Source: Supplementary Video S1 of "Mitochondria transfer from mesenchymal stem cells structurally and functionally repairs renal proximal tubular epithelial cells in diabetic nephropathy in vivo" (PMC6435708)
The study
The authors work on diabetic nephropathy in streptozotocin (STZ)-treated rodents. They study how bone marrow-derived mesenchymal stem cells (MSCs), and mitochondria isolated from them, interact with kidney proximal tubular epithelial cells (PTECs), in culture and in the animal.

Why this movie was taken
It is part of the live-imaging description of the co-culture. Primary PTECs from STZ-diabetic rats are grown with rat MSCs that were given mitochondria-targeted DsRed2 by lentivirus. Red reports mitochondria originating in the MSCs; the PTECs carry no added label and are seen in the grey phase-contrast image. Single panel, phase contrast and red fluorescence overlaid, widefield microscope, 37 °C, 5% CO2. Filming began 12 h after co-culture started; the printed clock counts from the start of filming and runs from 0 to about 9 h 40 min. Scale bar 50 µm. An arrow added by the authors marks red signal they followed (yellow in the legend, white in the last frame).

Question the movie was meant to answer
Where is the MSC-derived red label over time, and how do the labelled and unlabelled cells behave around each other?

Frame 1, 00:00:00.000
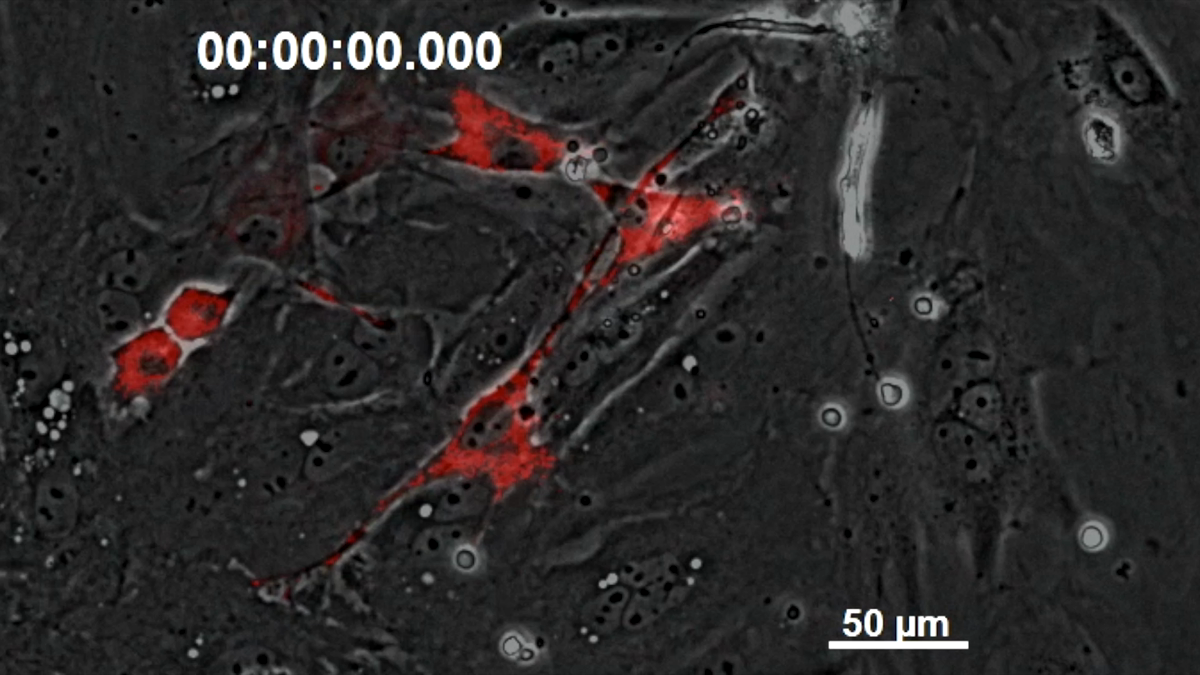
This co-culture brings together two cell types: flat proximal tubular cells from diabetic rats, which in the kidney depend on mitochondrial ATP to power reabsorption, and MSCs, whose mitochondria carry DsRed2. In other co-cultures, MSCs pass mitochondria to stressed cells through tunnelling nanotubes, vesicles or fusion. Here DsRed2 in a cell that previously lacked it would suggest transfer, though the label marks origin and does not show that a mitochondrion works.

Twelve hours into co-culture, the MSCs are attached and interspersed among the unlabelled cells. Their mitochondria crowd the cytoplasm around label-free nuclei and extend into long, tapering processes. Two strongly labelled MSCs appear linked by one such process, with DsRed2 along much of its length; it is thick enough to be an ordinary cell extension, and overlap cannot be told from continuity in widefield. A third bright MSC lies beside the upper one, so any label near them has more than one possible donor. Two compact labelled cells lie side by side, possibly recent daughters of a division. Between that pair and the third MSC, two spread cells carry only faint DsRed2: they may be weakly expressing MSCs or tubular cells that already received some label, and one frame cannot decide. Most surrounding spread cells, presumably PTECs, show no clear label, so they provide the background against which any new signal must be judged.

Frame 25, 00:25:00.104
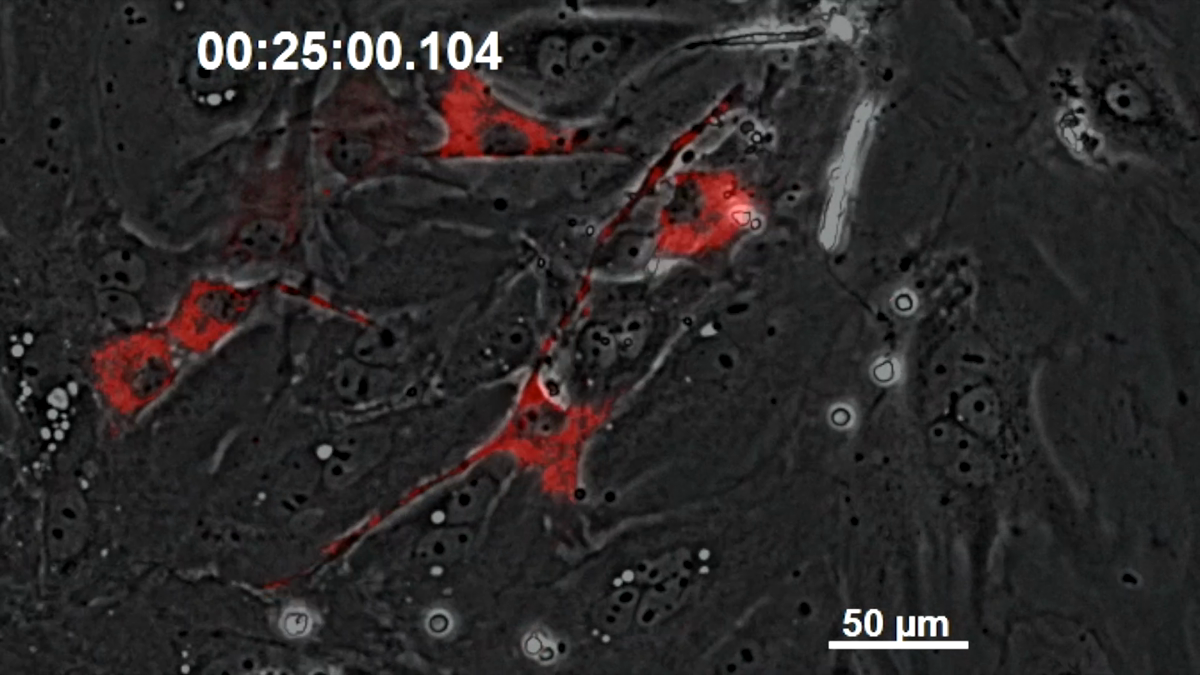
The MSCs are remodelling their shape and contacts within minutes, carrying their mitochondria with them, and no clear DsRed2 has yet appeared in a previously unlabelled cell. The upper of the two apparently linked MSCs draws in its corners and gathers into a compact body, while the long process stays in place beside it and runs on past it. This corrects the earlier reading: the process probably belongs to the lower MSC and merely crossed or touched its neighbour. As the process thins, its DsRed2 breaks into spaced segments, as expected if mitochondria sit in separate clusters along its cytoskeleton; net transport cannot be read at five-minute sampling.

The two compact cells flatten and enlarge, and their nuclei become clearer. Such respreading fits daughters re-adhering after division, though mitosis itself was not seen. The two faint cells have not visibly brightened, so their label still has no demonstrated origin.

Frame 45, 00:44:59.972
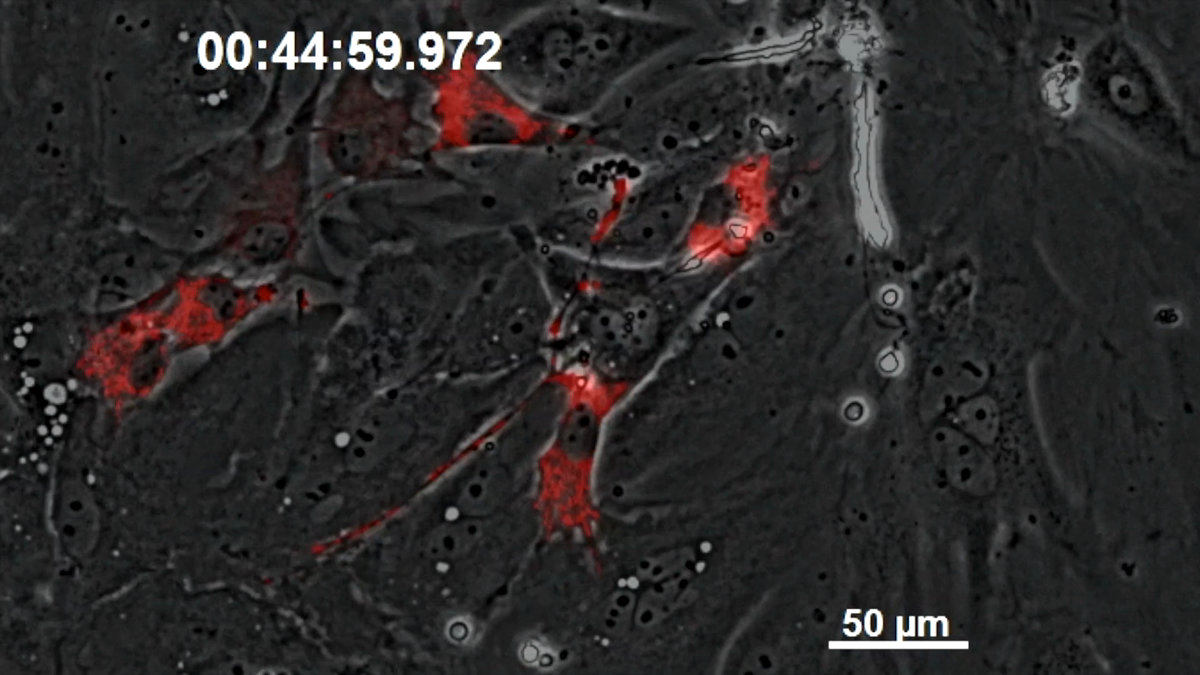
The lower MSC is repolarising: it withdraws its long process while its opposite side spreads. Between about 30 and 35 min the far end of the process pulls back some 40-50 µm past the upper MSC, then shortens only slowly, which suggests that an adhesion gave way under actomyosin tension. Because it recoils without taking the upper MSC along, this strengthens the view that it only crossed that cell. The MSC's nucleus lengthens, and its mitochondria gather on both sides of it, extending into the fringed, advancing edge.

Retraction packs the DsRed2 near the tip into a short rod beside a cluster of dark granules of unknown origin, over or against an unlabelled cell. Spaced DsRed2 segments still lead back to the MSC, so the rod is probably inside its process. It would become a transfer candidate only if left behind.

The paired cells also draw in a process, leaving small DsRed2 clumps near its base, one apparently separate, and spread further. The faint cells have not clearly brightened.

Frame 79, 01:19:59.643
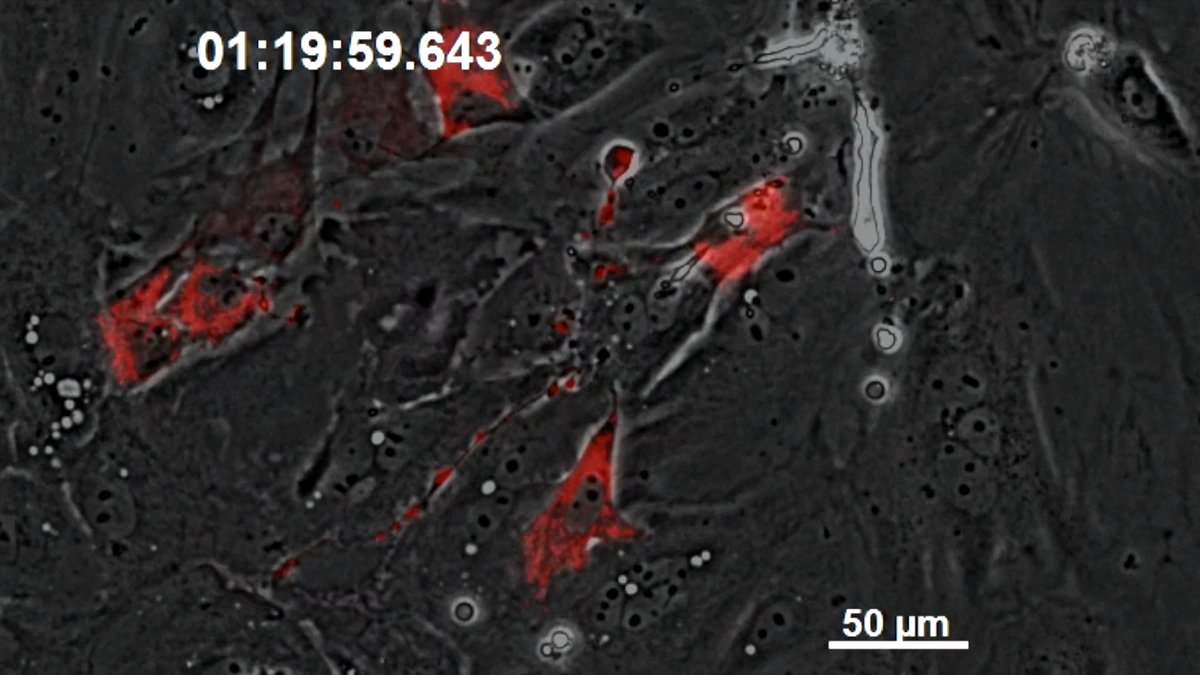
The lower MSC migrates away and sheds parts of itself, leaving mitochondria behind in stranded processes. By 55 min its labelled body has pulled clear of the point where both processes met; its nucleus then lies some 25 µm further on and its rear narrows to a thin tail. This is probably tail rupture, with contraction at the rear overcoming processes still anchored to neighbours; a fine label-free strand could still connect them.

The abandoned processes break into beads, as membrane tubes do when tension or cytoskeletal support is lost. The rod's tip rounds into a phase-bright-rimmed body about 10 µm across, replacing the dark granules. It is now a transfer candidate, but widefield cannot show whether it lies on, between or inside the unlabelled cells, so shed debris is equally possible. A dark, mostly label-free process from the third MSC reaches this body from about 55 min and withdraws by 1:15, with no visible exchange.

An unlabelled cell nearby divides: its chromosomes align by 55-60 min, separate into two sets at 1:05-1:10 and begin re-forming two nuclei by 1:20. At least one presumed PTEC can therefore complete chromosome segregation in this co-culture. The paired cells develop a clear border, and the faint cells do not brighten.

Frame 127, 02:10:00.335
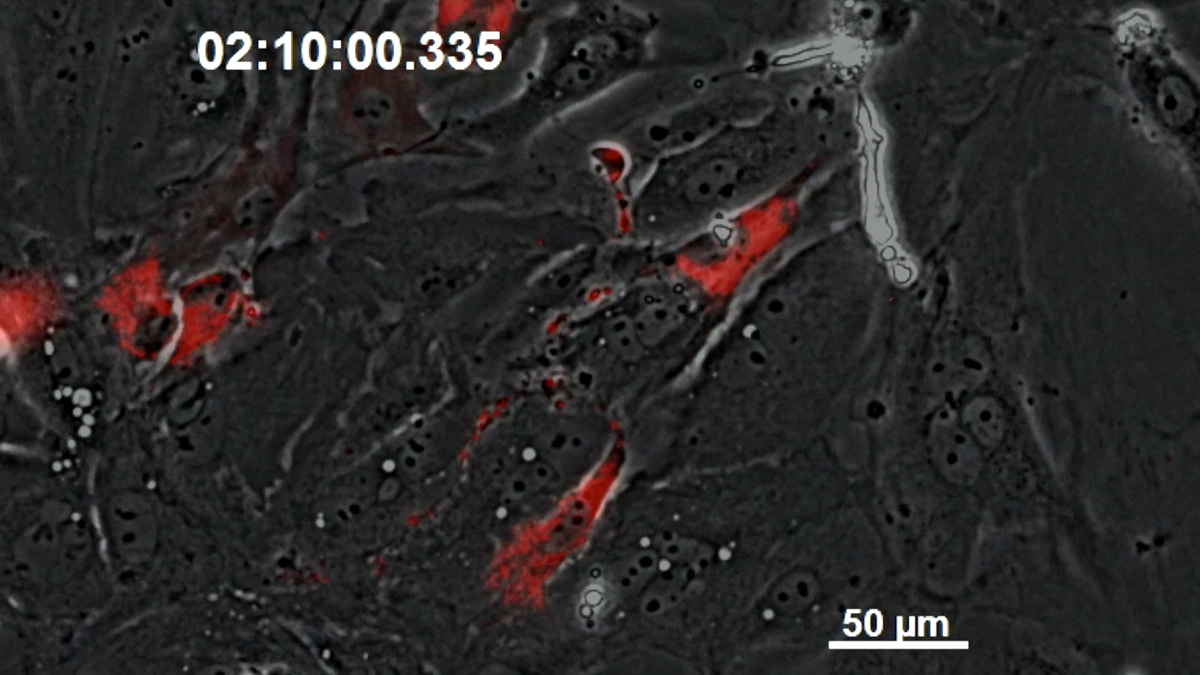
The lower MSC's abandoned processes are fragmenting into separate packets of mitochondria, the material from which a transfer could come. Between about 1:25 and 1:35 the long beaded process gives way: its near part draws back into a curved chain, while its far DsRed2 pieces stay stranded among unlabelled cells and become smaller and dimmer. Dispersal, degradation, focus change or uptake could each explain that.

The DsRed2-bearing rounded body keeps its phase-bright rim and short stalk, but the stalk now looks separated from the beads below. No unlabelled cell gains a spread-out network.

My earlier tail-rupture reading weakens: from about 1:45 the MSC's tail carries DsRed2 up to the remaining beads, so a tether may have survived. The cell narrows along that tail. The upper MSC also elongates and sends out a faintly labelled process away from it. The third MSC withdraws toward the edge of the view and away from the shed material. The two nuclei of the divided unlabelled cell re-form by about 2:00 without acquiring visible label around them. The paired cells draw in, and a blurred, rounded labelled cell enters beside them by 2:10. The faint cells do not brighten.

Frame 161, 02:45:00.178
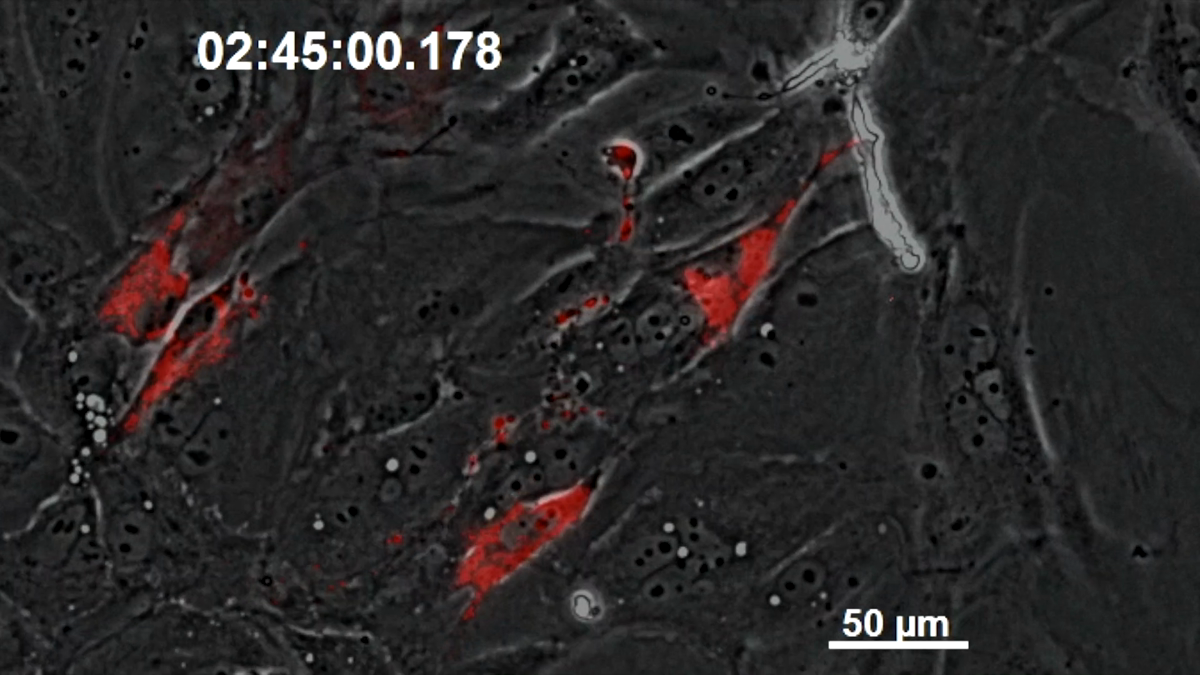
The lower MSC now lets go of the mitochondria it shed. Its DsRed2-filled tail shortens from about 2:20, and by 2:40-2:45 its rear is blunt, with a gap of roughly 20 µm to the nearest beads, while a pointed process extends at the opposite end. The tether inferred earlier has therefore probably broken or emptied, though a thin label-free strand could persist.

The curved chain left behind collapses into a few clumps between 2:25 and 2:35, probably as residual tension pulls the membrane tube together. These clumps border or overlie an unlabelled cell's nuclear region, but no network spreads from them, so uptake remains unproven. The rounded body and its stalk also persist.

The upper MSC narrows and sends DsRed2 into a lengthening process, with a separate cluster near its tip, consistent with mitochondria entering a new protrusion. The paired cells become spindle-shaped. The rounded labelled cell beside them was gone by 2:15, so it was probably a loosely attached passer-by. The faint cells do not brighten.

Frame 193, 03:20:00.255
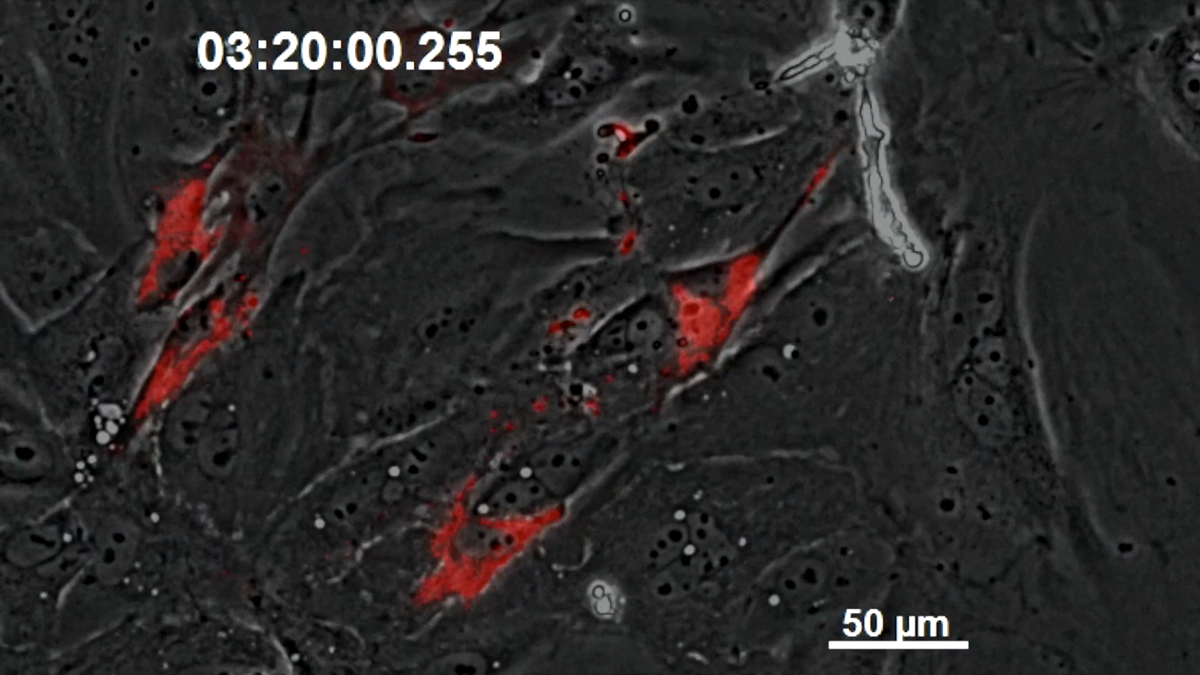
The lower MSC turns back toward the trail it abandoned. From about 3:00 it raises a DsRed2-filled arm on the side facing the beads, and by 3:20 its body forks around the nuclear region of a neighbouring cell, with mitochondria filling both branches. New protrusions along the old path could restore contact, or even recover shed material. Dim specks lie in between, but a gap of almost 20 µm remains, so my "lets go" may have been temporary. Meanwhile the clumps nearest it shift toward the central cluster by 3:00, then disperse into finer specks, without forming a network in an unlabelled cell.

The rounded body, stable until 3:10, loses its bright rim by 3:20, becoming irregular DsRed2 among dark droplets. Rupture, flattening or engulfment could explain this; a slight focus change may contribute.

The upper MSC's body withdraws from its process, which thins around an isolated mitochondrial cluster; extension has given way to retraction. The paired cells separate further. The faint cells do not clearly brighten.

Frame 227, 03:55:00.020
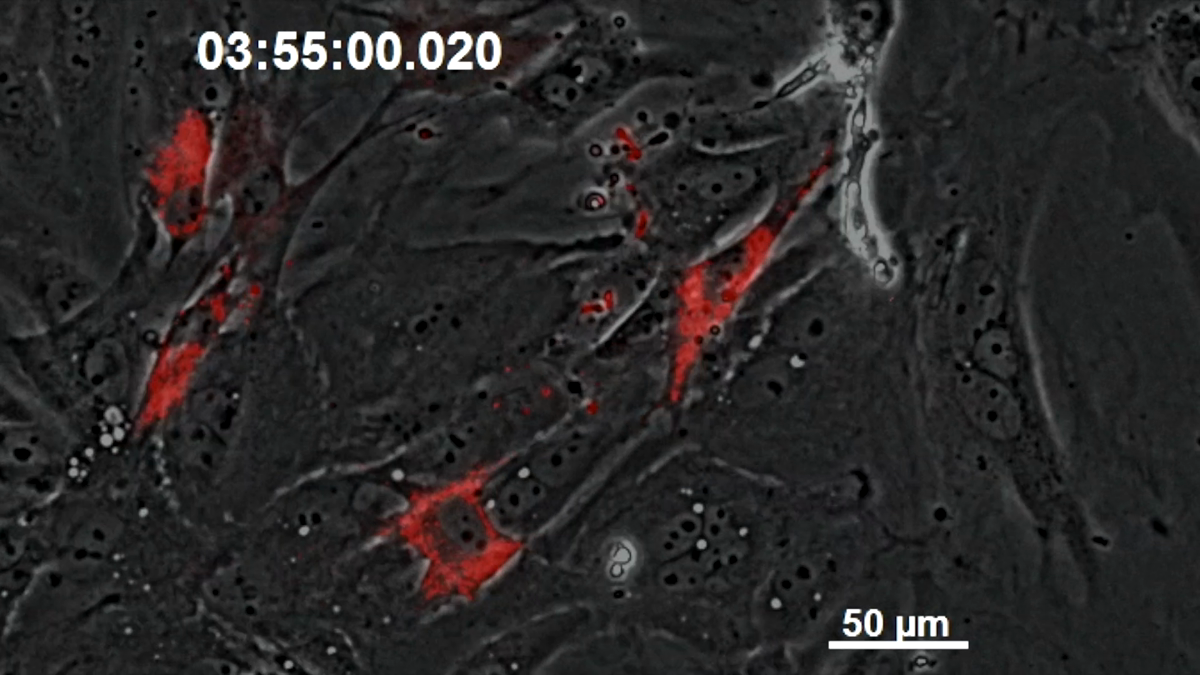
The lower MSC stops returning to its trail and spreads out instead. Its body becomes multipolar, with mitochondria ringing its own nucleus, while the two arms still bracket a neighbouring unlabelled cell's nuclei. The concave edge follows that neighbour, which suggests that the MSC is moulding itself around the cell rather than passing label into it. The arm facing the shed material does not bridge the gap of about 20 µm.

The shed mitochondria keep dividing and shifting. By 3:30-3:35 the former rounded body has given rise to ring-like vesicles, one with a DsRed2 crescent, while the rest becomes a short rod by 3:55. The central clumps move about 10 µm toward the upper MSC, perhaps carried by a moving neighbour or by residual tension. Vesicle formation fits membrane breakdown or engulfment, but no unlabelled cell acquires a network.

The upper MSC becomes spindle-shaped, with DsRed2 reaching into both ends, so its retraction was temporary. The paired cells part as the upper one migrates away, nucleus toward its rear; in the lower, mitochondria separate into a main mass and scattered clumps. The faint cells do not brighten.

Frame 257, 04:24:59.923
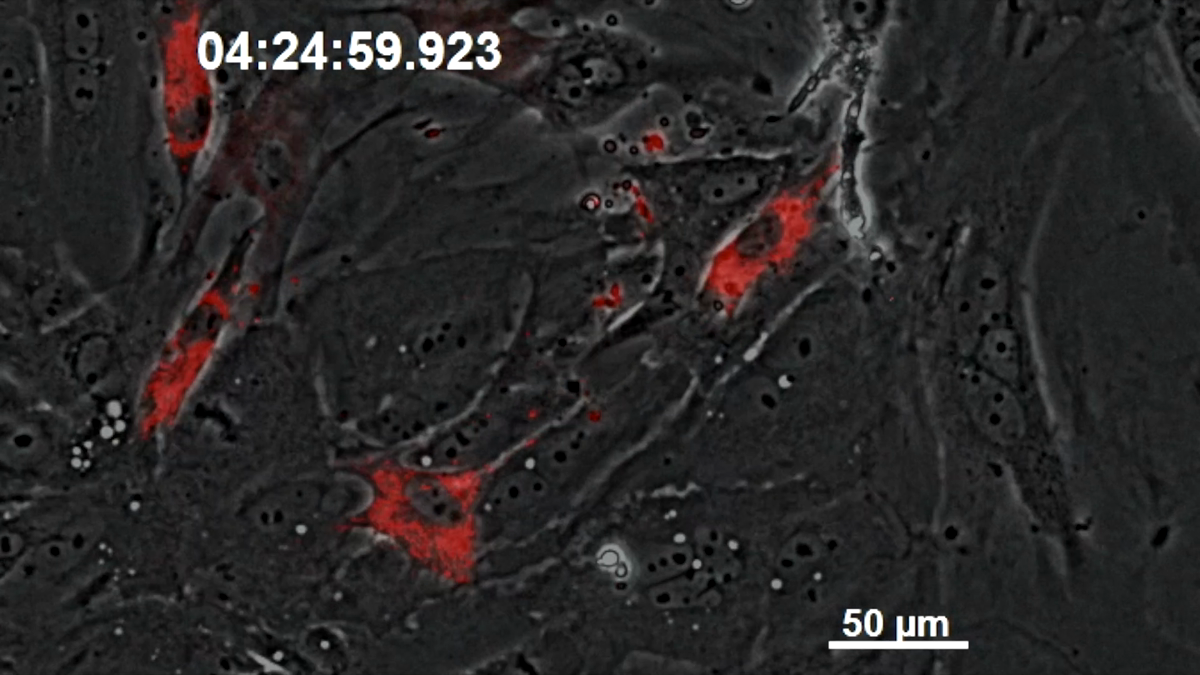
The lower MSC reaches back toward its trail again while its body shifts the other way. From about 4:05 it sends DsRed2 into a thin process along a neighbour's border, narrowing the gap to the nearest shed specks to roughly 10 µm. This partly reverses my reading that it had stopped returning, but contact is not shown. By 4:25 the DsRed2 there is an isolated spot, so mitochondria may be entering the process or being stranded as the body leaves.

The upper MSC retracts its rear by about 35 µm, mostly before 4:15, and becomes compact. Unlike the lower cell, it leaves no obvious trail, so its rear adhesions probably released without tearing.

The shed clumps persist; one rod rounds up by 4:20, but no unlabelled cell gains a network. The upper paired cell elongates and migrates farther away. In the lower one, the scattered clumps now appear to flank its nucleus, making them likely part of its own mitochondria. The faint cells do not clearly brighten.

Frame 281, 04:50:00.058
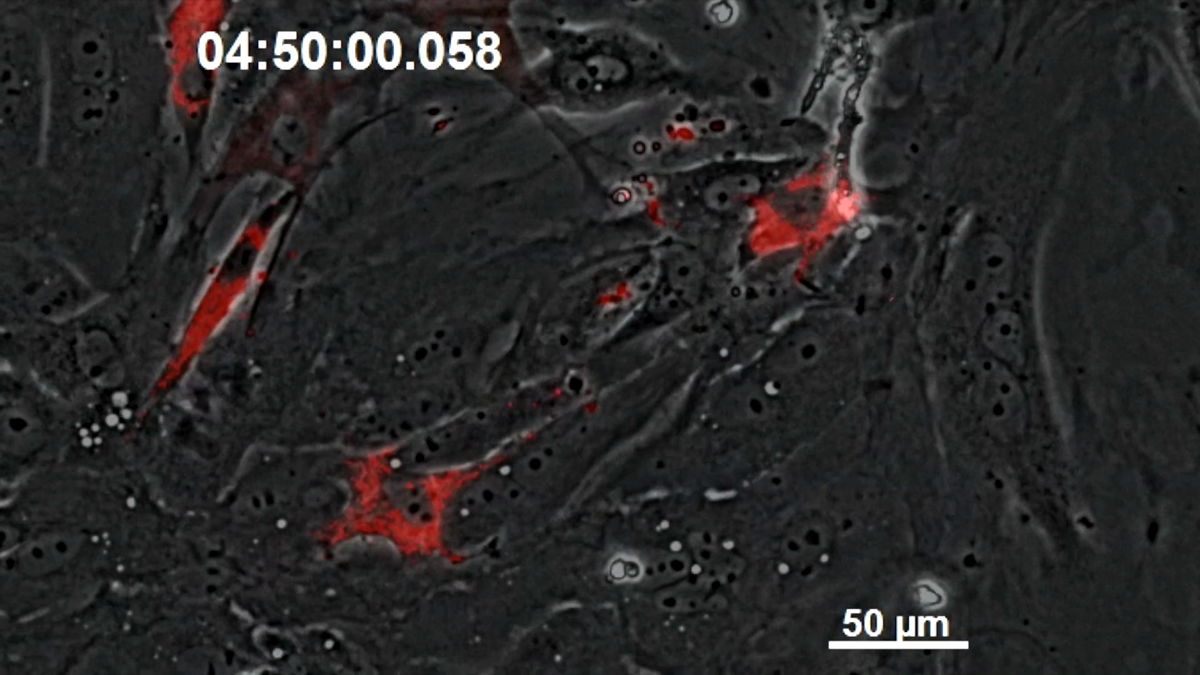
The upper MSC moves onto a neighbour's phase-bright, beaded process and respreads there. Its nucleus advances some 15-20 µm; from about 4:40 its rear hollows and a second arm extends, and by 4:50 its DsRed2 overlaps the process tip. This looks like protrusion at the contact with release behind. Widefield cannot separate overlap from transfer, and no DsRed2 runs along the rest of that process.

The lower MSC draws in its flanks between anchored corners, becoming star-shaped. DsRed2 now runs nearly continuously from it to the formerly isolated spot, favouring mitochondria in a surviving process over stranding. A label-free stretch of about 20 µm still separates this from the next bead.

The ring vesicles and adjacent clumps shift together by about 10 µm while a nearby nucleus hardly moves, suggesting that a moving cell carries them. A dark process from one faint cell now ends near the vesicles; scavenging is possible, but uptake is not seen. The lower paired cell narrows and its clumps consolidate, supporting their being its own. The faint cells do not brighten.

